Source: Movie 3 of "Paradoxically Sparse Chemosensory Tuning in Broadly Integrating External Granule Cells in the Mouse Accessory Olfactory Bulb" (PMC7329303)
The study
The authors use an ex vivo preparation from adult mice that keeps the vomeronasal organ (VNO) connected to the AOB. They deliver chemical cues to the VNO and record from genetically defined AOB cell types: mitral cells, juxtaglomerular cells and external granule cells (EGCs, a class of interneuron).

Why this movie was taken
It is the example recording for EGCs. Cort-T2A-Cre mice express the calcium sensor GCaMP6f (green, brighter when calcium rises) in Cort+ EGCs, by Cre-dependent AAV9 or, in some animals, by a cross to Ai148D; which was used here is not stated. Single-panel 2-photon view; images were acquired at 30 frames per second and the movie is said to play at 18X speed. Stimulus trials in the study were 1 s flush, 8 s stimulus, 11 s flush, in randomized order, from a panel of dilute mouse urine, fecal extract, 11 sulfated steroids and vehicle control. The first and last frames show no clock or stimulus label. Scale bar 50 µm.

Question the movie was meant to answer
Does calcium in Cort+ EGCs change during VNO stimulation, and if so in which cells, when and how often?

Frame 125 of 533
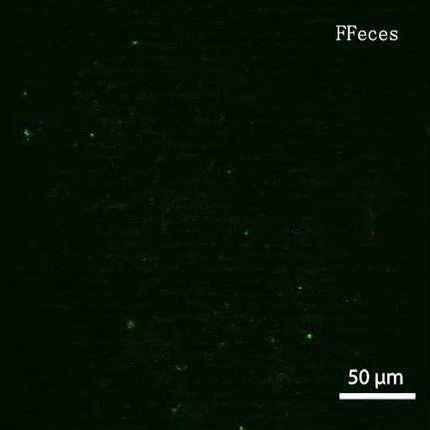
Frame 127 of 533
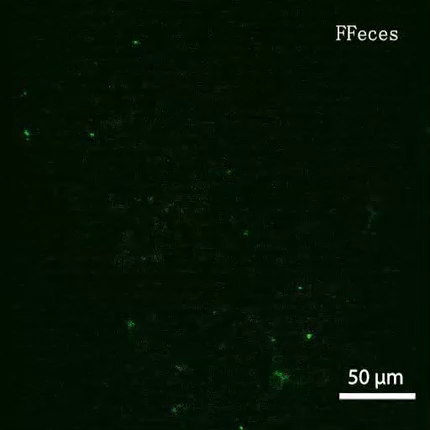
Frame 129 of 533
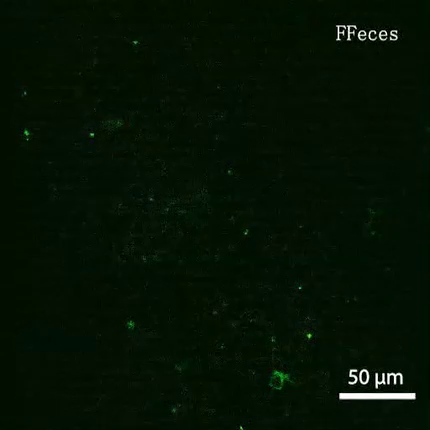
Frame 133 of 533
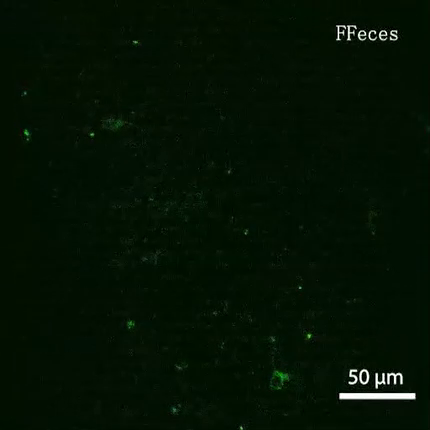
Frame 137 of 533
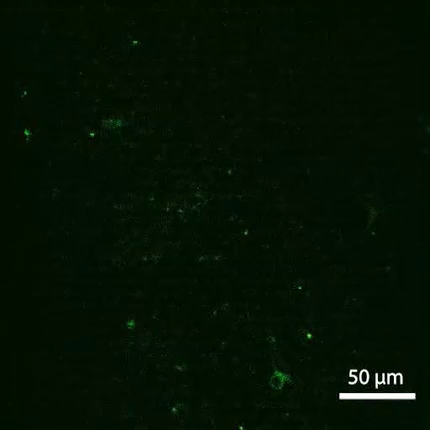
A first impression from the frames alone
EGC calcium rises clearly only to two natural blends, not to the steroid Mix or any single coded stimulus. Frames show sustained calcium rises only with FFeces and FUrine. Mix, the eleven coded stimuli and MeOH give none, in either the labelled periods or the flushes. EGCs are thought to pool mitral input, so broad responses would be the simple expectation. Silence to Mix suggests (inference) a high threshold or a need for a particular set of active mitral cells. Each stimulus appears once, few cells are visible, and later trials fall in a drifted focal plane, so this is a candidate and not a measured tuning curve.

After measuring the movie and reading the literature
Smell-circuit interneurons answer natural extracts, barely steroid mix
In one recording of inhibitory cells in the mouse accessory olfactory bulb, two clear cells and two fainter areas brightened for only two of fifteen stimuli, faecal extract and (more weakly) urine, which is what the source paper reports; a steroid blend gave at most a brief flicker in one cell.

External granule cells are inhibitory neurons of the accessory olfactory bulb, fed by many mitral cells. The first reader saw calcium rise only to two natural extracts and inferred a high threshold, pointing to silence during a steroid Mix.

What could not be tested comes first. The movie has one trial per stimulus, no voltage record and no mitral signal, and no other movie shows EGCs during chemical stimulation. Mechanism is therefore untested here.

What is seen: 2 of 15 stimuli, female feces and female urine, light up coherent structures. All four regions rise to feces. The lower soma and streak rise clearly to urine; the upper soma and diffuse zone only marginally. Focus drifts, but the field still matches its early pattern around Mix.

Complete silence to Mix is not supported. The lower soma flickers at frames 201 and 207-208, in its own footprint, larger as a trial response than 594 of 594 displaced filters. It is about a tenth of the urine response. A similar flicker falls in A7864, and the paper shows spontaneous EGC events (Fig. 6F), so it may not be caused by Mix. The other three regions show nothing, with limits that are loose relative to urine.

Mix does reach mitral cells in Movie 1, with the same stimulus order: 41 of 88 response peaks. But a further test went against making much of this. After subtracting local surround, 11 of 22 urine-responsive mitral peaks also barely respond to Mix. One EGC doing the same is unremarkable.

The source paper, whose text I opened alongside the first measurements, already makes the central claim. Figs. 4, 5 and 7 report that 41 of 65 EGCs respond only to natural blends, and that patched EGCs show broad subthreshold steroid responses with spikes mainly to feces and urine. The threshold explanation is theirs, and was anticipated in slices (PMC6712203). Twenty-four of 65 EGCs do respond to steroids, so 'only natural extracts' describes this field and not all EGCs.

Left over is one unplotted comparison. Fig. 1A lists the steroid blend as stimulus 15 and Fig. 1C shows three mitral cells responding, but no figure or text passage I read gives an EGC result for it. The authors' randomized repeats could settle it if the blend was kept in them.

Verdict: a real pattern, essentially the source paper's own result, with one small and weakly supported addition.

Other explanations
1. Field sampling (about 0.4 for the Mix part). For: only two clear somata. In Movie 1, after local-surround subtraction, 11 of 22 urine-responsive mitral peaks also have a Mix/urine ratio of 0.17 or less (median 0.20), so one EGC at 0.10 is not exceptional. Against: without subtraction only 3 of 69 peaks are that low (median 0.41), but that measure includes surrounding neuropil.
2. Need for a particular mitral set, e.g. non-steroid channels (about 0.15). For: Mix recruits many mitral cells in Movie 1. Against: untested; some EGCs respond to steroids.
3. Failed or weak Mix delivery in this preparation (about 0.15). Mitral activity was not recorded here, so not excluded. Against: feces and urine were delivered in the same run.
4. Adaptation after feces (about 0.05). Against: Movie 1 has the same order and mitral cells respond to Mix.
5. Focus drift (under 0.05 for Mix; possible for late trials).
6. Sensor insensitivity (low). Against: Fig. 6H-I; for: Fig. 6D. Single spikes may be missed, as the authors note.

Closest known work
Nearest: PMC7329303 (opened; source paper). Same EGC pattern and mechanism, 65 imaged and 18 patched cells. Left as new: only the EGC trial with the steroid blend, which it does not plot.
PMC6712203 (opened at passages): Cort+ EGCs rest about 40 mV below spike threshold and 'may require extensive activation by MCs'. Same mechanism proposed from slices; no chemosensory stimuli.
PMC9962775 (opened at passages): internal granule cells; those passages give no EGC tuning or steroid blend.
PMC11379389 (abstract; one term search, no match): interneurons of the main bulb, not a test of this.
Kato et al. 2013: known only as cited in the source; not opened.

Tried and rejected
Complete silence to Mix: rejected. The blips as a proven Mix response: rejected (one trial; similar blip at 297 in A7864; spontaneous EGC events in Fig. 6F). Mix as exceptional in EGCs compared with mitral cells: weakened by my own test, 11 of 22 surround-subtracted mitral peaks as low. The 65% Mix/urine signal in Movie 1 as a cell measure: rejected, it is pooled over 103,818 px and includes neuropil. An E1050 response: rejected; negative values are decay after feces and the rise at 155-158 straddles label onset. Drifting bright puncta: not responses. Keyframe jumps: 201, 207 and 297 are not among the 20 largest frame differences. Adaptation after feces: mitral cells respond in the same order. Movie 2 as a Mix control: uninformative.

